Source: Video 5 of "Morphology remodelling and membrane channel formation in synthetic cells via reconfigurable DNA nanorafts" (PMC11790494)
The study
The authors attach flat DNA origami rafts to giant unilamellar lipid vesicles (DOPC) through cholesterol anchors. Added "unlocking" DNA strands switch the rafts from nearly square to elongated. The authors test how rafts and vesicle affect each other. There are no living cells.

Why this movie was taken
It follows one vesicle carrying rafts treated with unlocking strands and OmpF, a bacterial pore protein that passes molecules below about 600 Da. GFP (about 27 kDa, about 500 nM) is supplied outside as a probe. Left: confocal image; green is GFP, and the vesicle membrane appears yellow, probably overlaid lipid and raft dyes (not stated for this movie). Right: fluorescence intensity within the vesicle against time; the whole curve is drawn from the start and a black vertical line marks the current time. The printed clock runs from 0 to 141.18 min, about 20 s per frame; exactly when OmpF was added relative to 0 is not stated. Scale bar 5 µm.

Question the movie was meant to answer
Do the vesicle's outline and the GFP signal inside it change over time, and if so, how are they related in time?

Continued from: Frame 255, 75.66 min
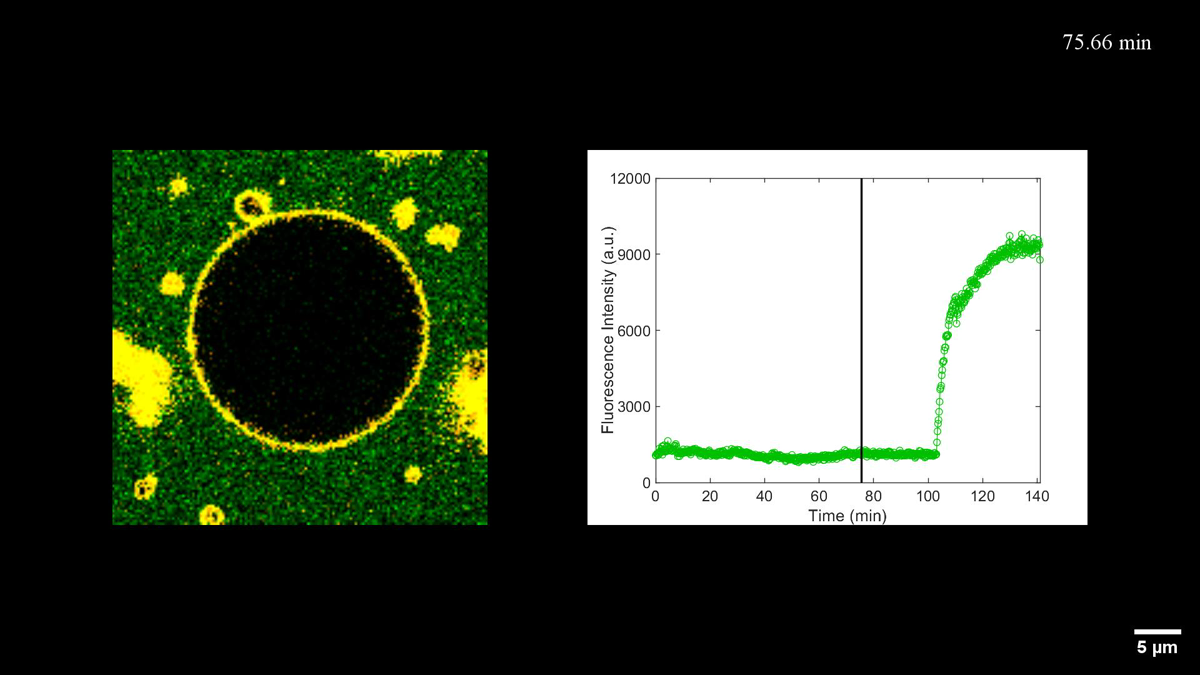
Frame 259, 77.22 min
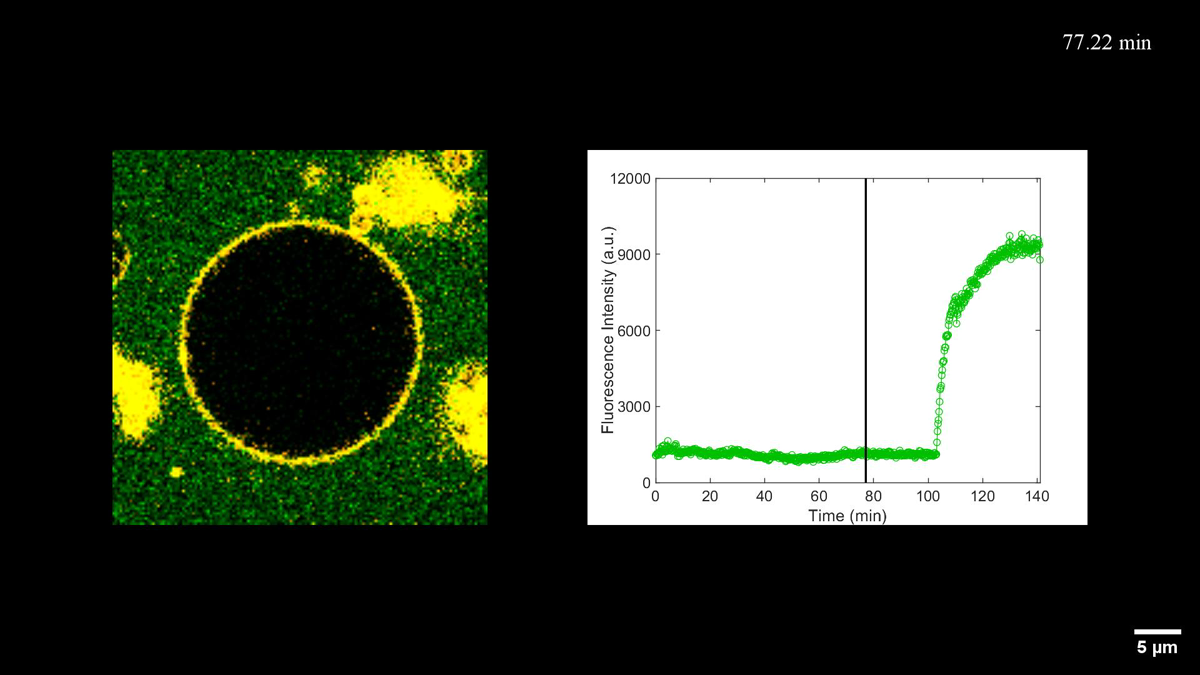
The vesicle remains spherical and closed to GFP even as a large membrane-labelled aggregate closes in on it. The aggregate enters above the vesicle and advances until, at 77.22 min, a small hollow vesicle at its edge lies against the upper shoulder. The large vesicle's outline shows no dent there, as expected for a fairly taut membrane or a very weak contact force. The bodies on both flanks make much the same roughly 1.5 µm shift in the last step, so sample drift explains the vesicle's movement better than a push from the aggregate.

The small vesicle that rested on the opposite shoulder is absent at 76.05 min, back at 76.44 min and gone again at 76.83 min. It, or another like it, is probably moving in and out of the focal plane rather than fusing.

The section stays near 25.5 to 26 µm across, so the slight narrowing noted earlier is not continuing. The lumen stays dark and the trace near 1,150 a.u., so this contact has not detectably opened the membrane.

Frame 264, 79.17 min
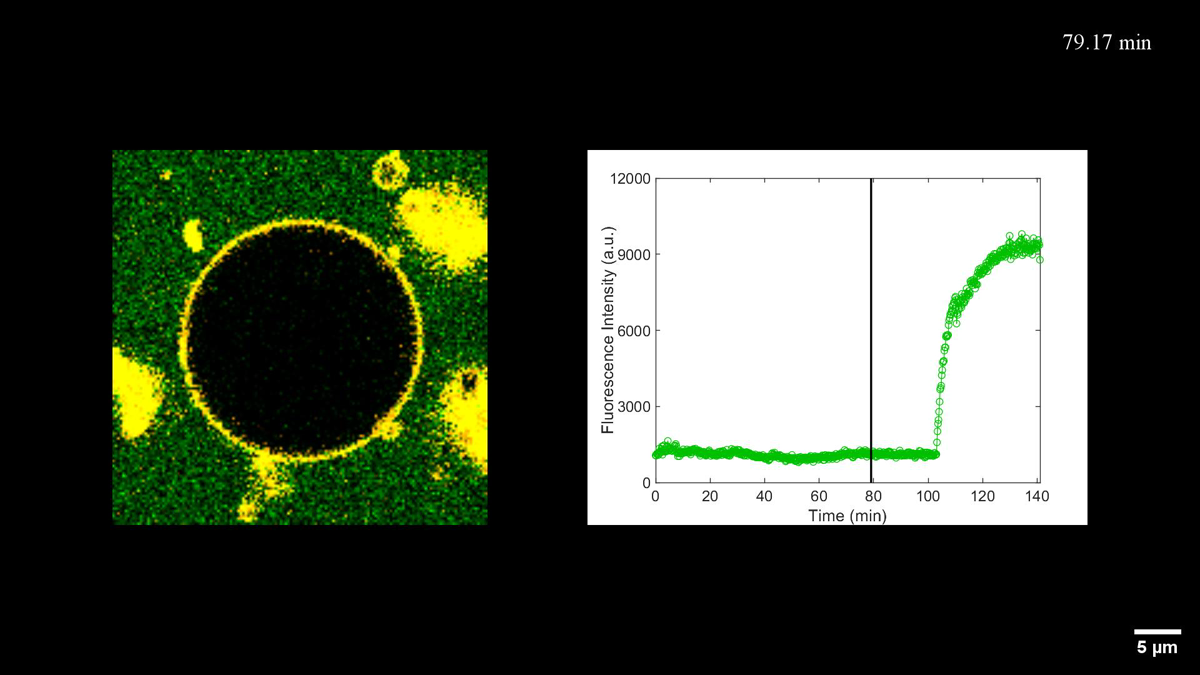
The vesicle stays spherical and sealed while small membrane-labelled bodies come into contact with its outer surface. The aggregate at the upper shoulder draws away by 79.17 min, leaving no dent or visible tether, so that contact was weak or only apparent in this slice.

A knobbly cluster appears against the lower flank by 77.61 min and is still there at 79.17 min, resembling a small hollow vesicle at 78.78 min. It changes form and wanders a few micrometres along the membrane, so it is probably a loose group of small vesicles touching or weakly adhering. Its abrupt appearance from outside the section argues against budding, although membrane rotating into the plane could look similar. The outline beneath it is neither pulled out nor pushed in, as expected for a fairly taut bilayer, and no fusion is seen.

The section remains near 26 µm across, the lumen dark and the trace near 1,100 a.u. These contacts therefore cause no detectable swelling or GFP entry.

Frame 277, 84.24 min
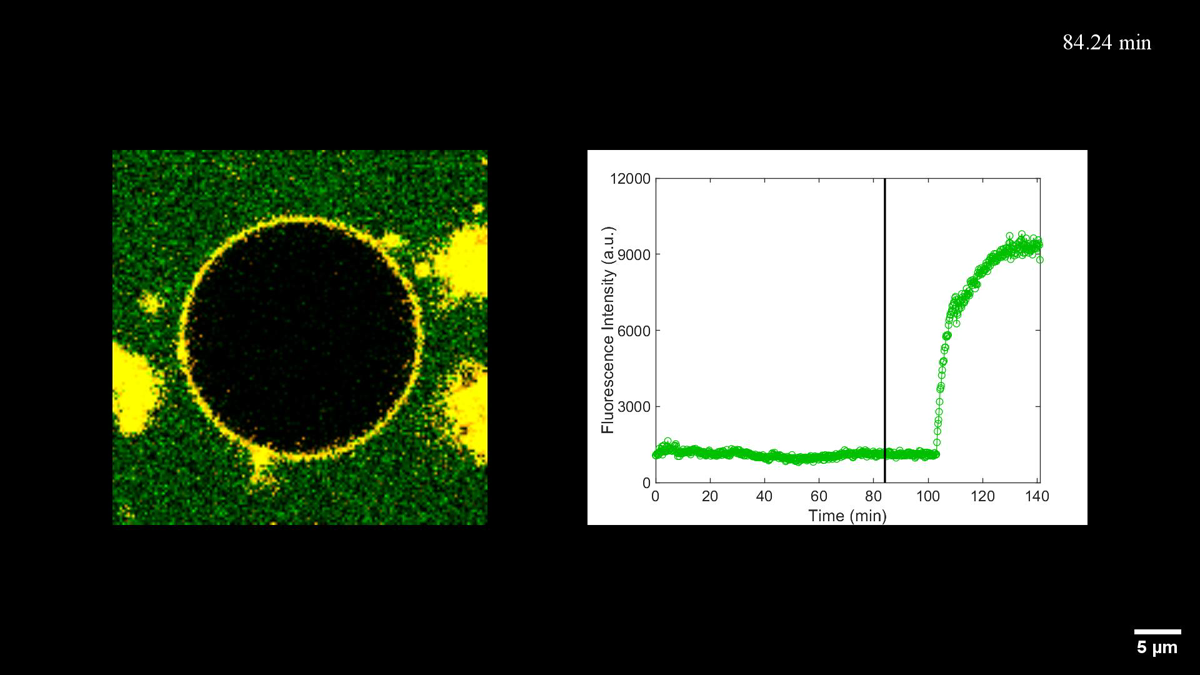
The vesicle remains spherical and sealed, and at least one of its outside contacts now looks like real adhesion. The cluster under the membrane changes form, from a ring-like small vesicle at about 80 to 81 min to a ragged tuft and then a short stub. Its contact point nevertheless stays at nearly the same place on the outline for five minutes, which makes the loose, wandering contact suggested earlier less likely. The cluster is probably small vesicles or membrane debris pivoting about an attachment and moving partly out of focus. Rafts might help hold it, but a lipid tether would look similar.

By contrast, the bead on the other lower flank is gone by 79.95 min, and the aggregate nears or touches the upper shoulder around 81 to 82 min before receding. Neither leaves a lasting dent or shows fusion.

The section stays near 26 µm across, the lumen dark and the trace near 1,100 a.u. Minutes of adhesion thus cause no detectable swelling or GFP entry.

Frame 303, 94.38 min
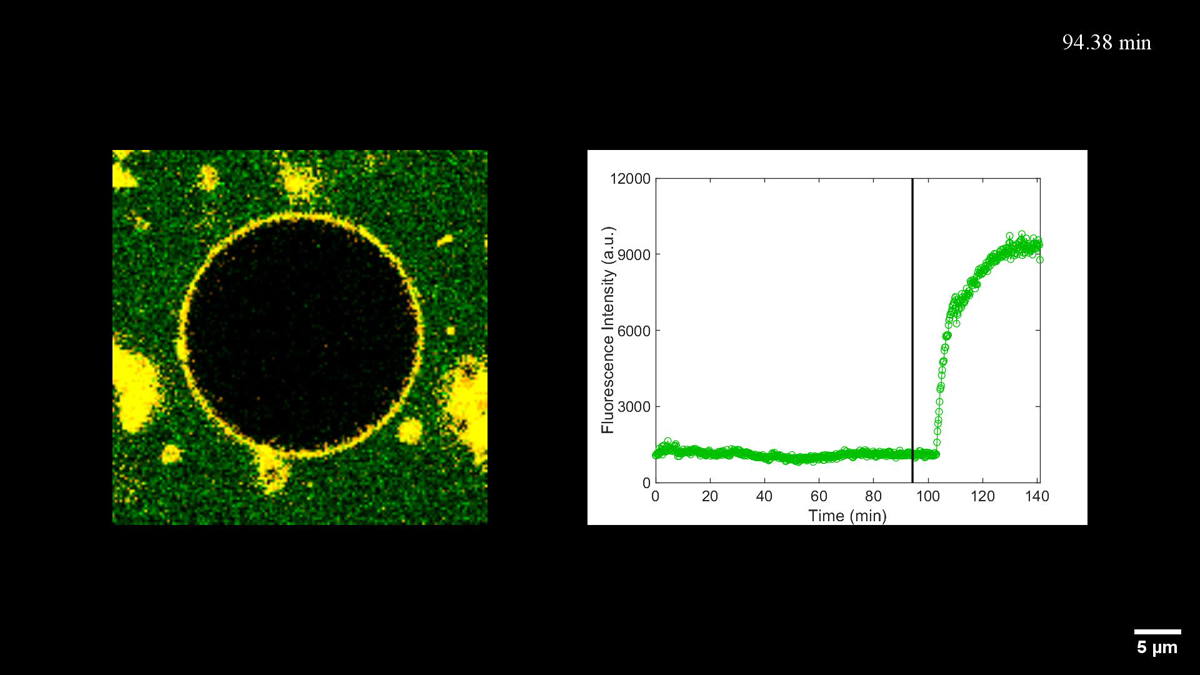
The vesicle holds its spherical shape and keeps GFP out. Its section stays near 26 µm across in both directions, so it shows no progressive swelling as the rise in the trace approaches, about 9 min ahead. That does not rule out growing tension: a diameter increase of 1% means about 2% more area, a substantial stretch for a bilayer yet barely resolvable here.

The cluster under the lower membrane remains attached at nearly the same point for the whole interval, strengthening the case for adhesion. It shrinks to a stub at 89.31 min, then reappears, and by 92.82 to 94.38 min looks like a small hollow vesicle, probably swinging in and out of focus on its attachment. The parent outline is not drawn out there. The aggregate at the upper shoulder has left by 87.75 min without a lasting dent.

The lumen stays dark and the trace flat near 1,100 a.u. The vesicle has now been round for over 40 min without detectable GFP entry.

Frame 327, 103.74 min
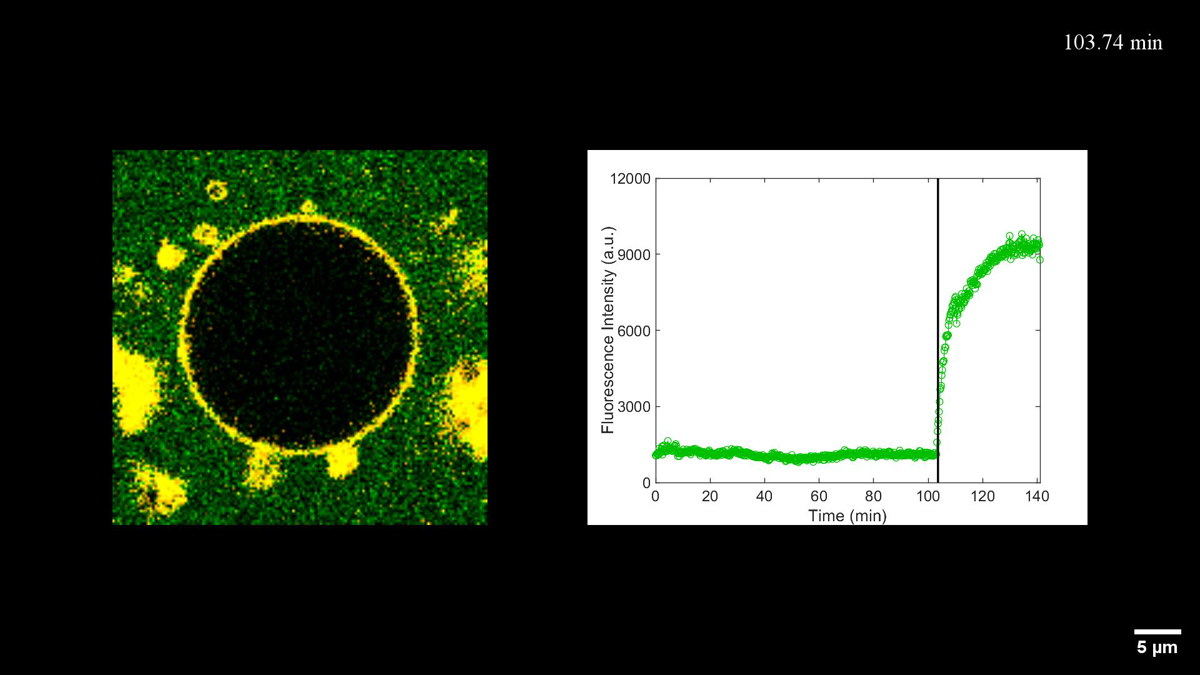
The membrane has just begun letting GFP through, after roughly 50 minutes as a sealed, round vesicle. The lumen is still dark at 102.96 min, is faintly brighter at 103.35 min, and carries an even speckle by 103.74 min as the trace begins its steep rise. GFP is too large for OmpF, so a wider opening must have formed. None is visible, as expected for a nanometre-scale pore, and GFP diffuses across a lumen this size within seconds, so its even spread cannot locate the entry site.

The vesicle also shrinks at the moment it opens. Its section holds near 26.5 µm through 102.96 min, then narrows by about 2% in both directions within the same 20 s step in which GFP first appears. Unlike the narrowing near 75 min, this comes without a brighter bath, and the neighbours and attached cluster keep their size, so a focal shift is unlikely; a small vertical move of the vesicle alone cannot be excluded. A 2% smaller sphere has about 4% less area, close to the few percent a bilayer can stretch, so a pore that relaxed membrane tension and released some contents would explain both changes. Elongated rafts might help open or stabilise such a pore. Small bodies touch the membrane, but the attached cluster was there long before, and no fusion is seen.

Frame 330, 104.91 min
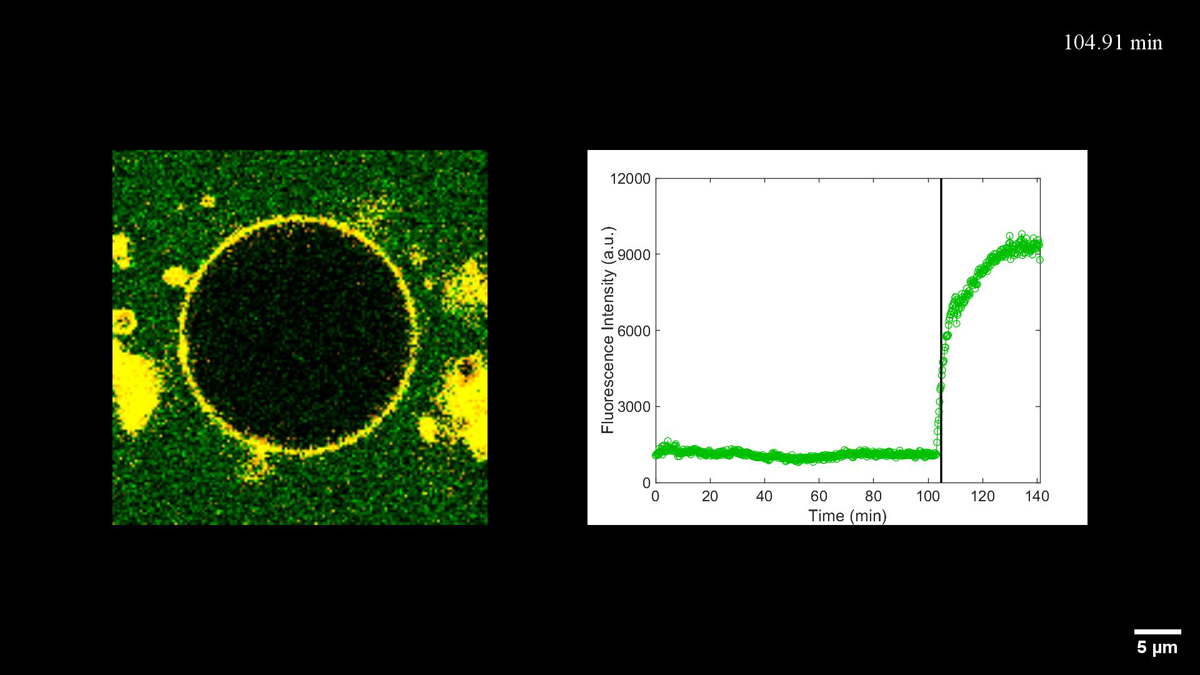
GFP keeps leaking into the intact, spherical vesicle, so the opening is staying open or repeatedly reopening. The lumen's faint speckle strengthens steadily and evenly, and the trace climbs from roughly 2,500 to 4,200 a.u. in just over a minute. In plain fluid vesicles, tension-opened pores reseal within about a second and release only part of the contents [PMC4197780], so one brief rupture fits poorly.

A rough diffusion estimate suggests either one hole a few hundred nanometres wide or at least tens of pores a few nanometres across, so a single nanometre-scale pore is not enough. Rafts could hold pore edges open. The images here cannot show this, but a companion movie of the same paper supports it: a leaky vesicle with elongated rafts refills with GFP after bleaching, at about 0.14 per minute, whereas one whose rafts were switched back stays dark for 20 min.

The section narrows only slightly further, to just under 26 µm, so the abrupt shrinkage does not continue at pace and the vesicle is not collapsing. The small body beside the attached cluster is gone by 104.13 min, yet entry continues, so its contact is not needed to sustain the leak. The cluster itself remains.

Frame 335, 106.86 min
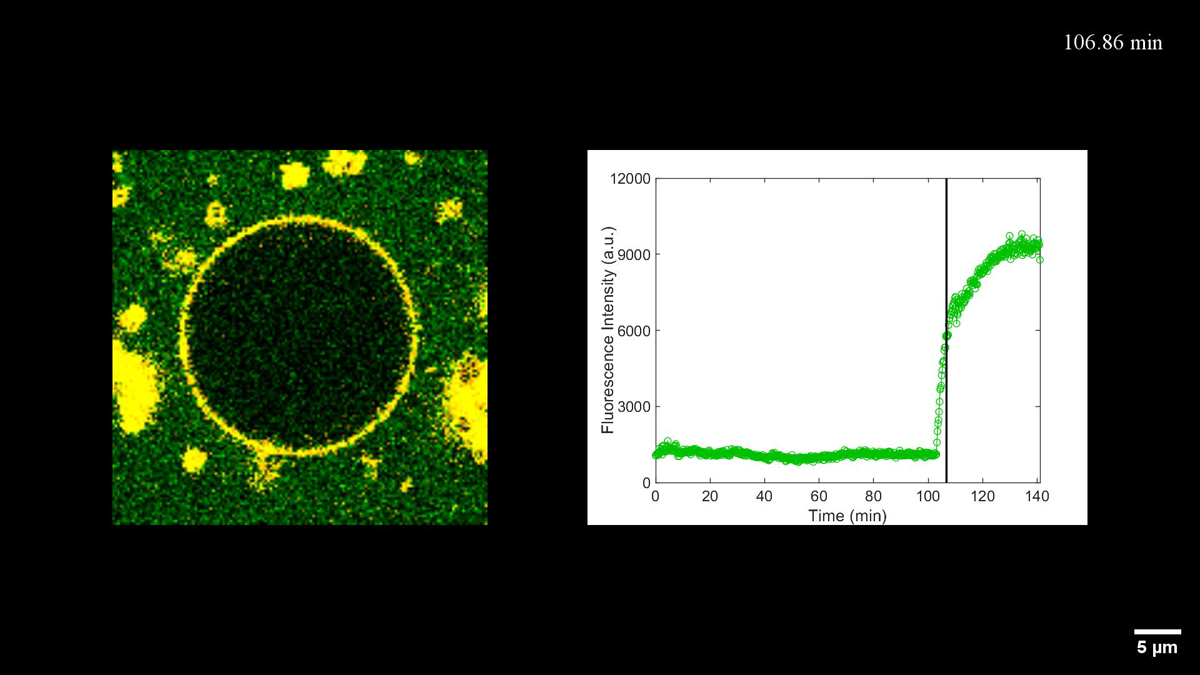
GFP is still flowing in through a membrane that stays open, but entry is slowing as the lumen fills. The trace climbs from about 4,000 to 5,800 a.u. in two minutes, roughly half the pace of the preceding minute. Most of that slowing is expected, because inward diffusion weakens as the concentration difference shrinks, and the lumen is still clearly darker than its surroundings. The fall in rate is slightly steeper than the remaining difference predicts, so partial pore closure is possible but not established here.

The lumen's speckle brightens evenly, with no bright plume marking an entry site. The vesicle remains round and near 25.5 µm across, so a leak lasting over three minutes has not collapsed it or visibly restored its slack. That fits many small, sustained pores more easily than one wide hole, which line tension would tend to close unless rafts or protein lined its rim.

The lower cluster stays attached while other bodies touch and leave without visible fusion.

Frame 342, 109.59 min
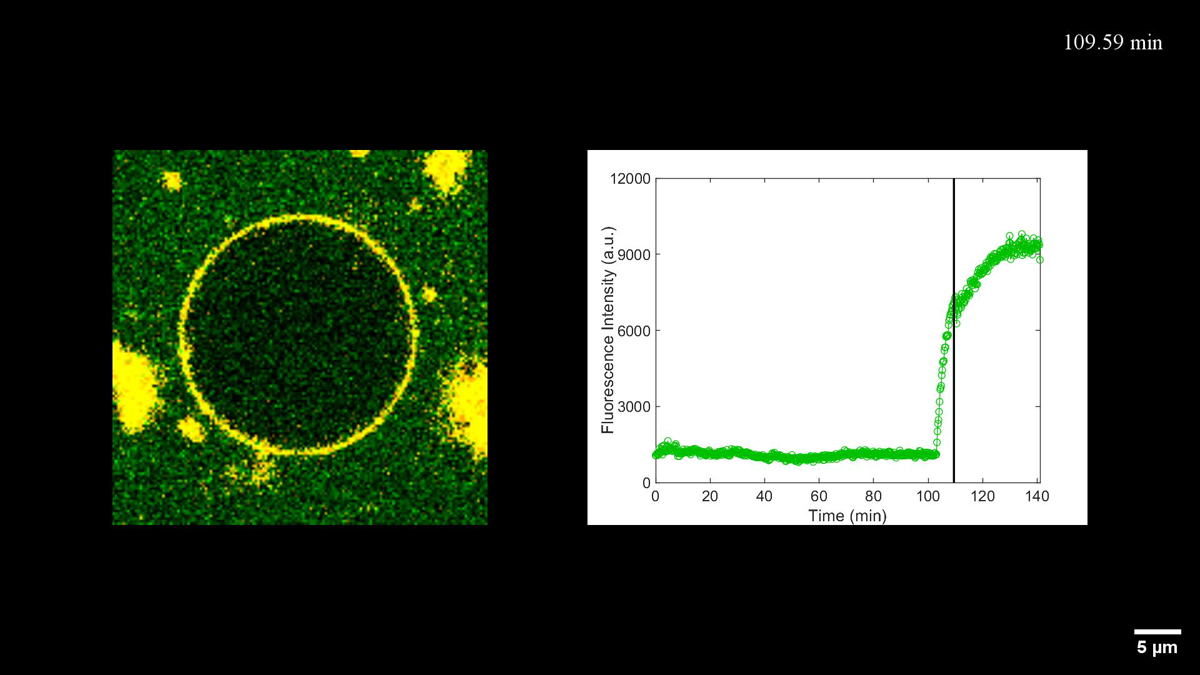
GFP is still entering, but each remaining unit of concentration difference now drives less of it, so the membrane is probably becoming less permeable as well as the lumen filling. The trace rises from about 5,800 to 7,000 a.u. in 2.7 minutes, half the previous pace. Taking the curve's final level, about 9,300, as equilibrium, the fractional filling rate falls from roughly 0.2 to 0.15 per minute. This strengthens the earlier suggestion of partial pore closure. Some pores may be resealing as tension falls while others stay open, perhaps held by rafts, but no pore can be seen, and the estimate depends on that plateau being true equilibrium.

The lumen brightens evenly and remains darker than outside. The vesicle stays round and near 25.5 µm across, so any loss of permeability comes without visible reshaping. The lower cluster remains attached, varying in form, and a small body touches the flank facing the larger neighbour around 109.20 min without visible fusion, so neither contact explains the slowing.

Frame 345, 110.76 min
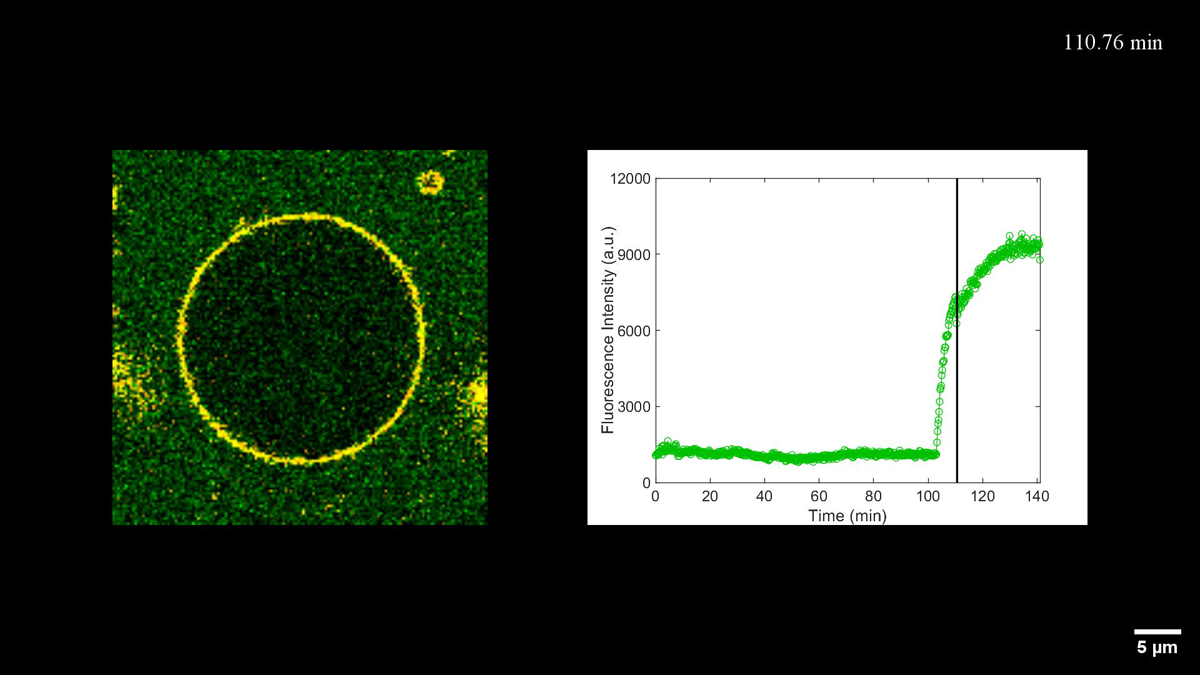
The vesicle is still leaky and spherical, but the last step probably shows a different section through it rather than swelling. Its outline holds just under 26 µm until 110.37 min, then within about 20 s widens by about 4% in both directions. On a sphere, that means about 8% more membrane area, beyond what a bilayer can usually stretch without hidden reserves. The lower cluster and much of the flanking bodies vanish in the same step, and the membrane line thins, so the section probably moved nearer the equator.

The plotted value drops briefly from about 7,200 to 6,300 a.u. GFP should not leave against its gradient, and lumen and bath dim together by about 15%, leaving their ratio unchanged, so this dip is optical. This is what a focal shift looks like here, and the narrowing at the onset of entry showed none of its signs, so real pore-driven shrinkage remains the better reading of that earlier step. My filling rates do need caution, because their final level was recorded after this shift.

The cluster's disappearance does not show detachment, and the small hollow vesicle touching the flank at 110.37 min shows no fusion.

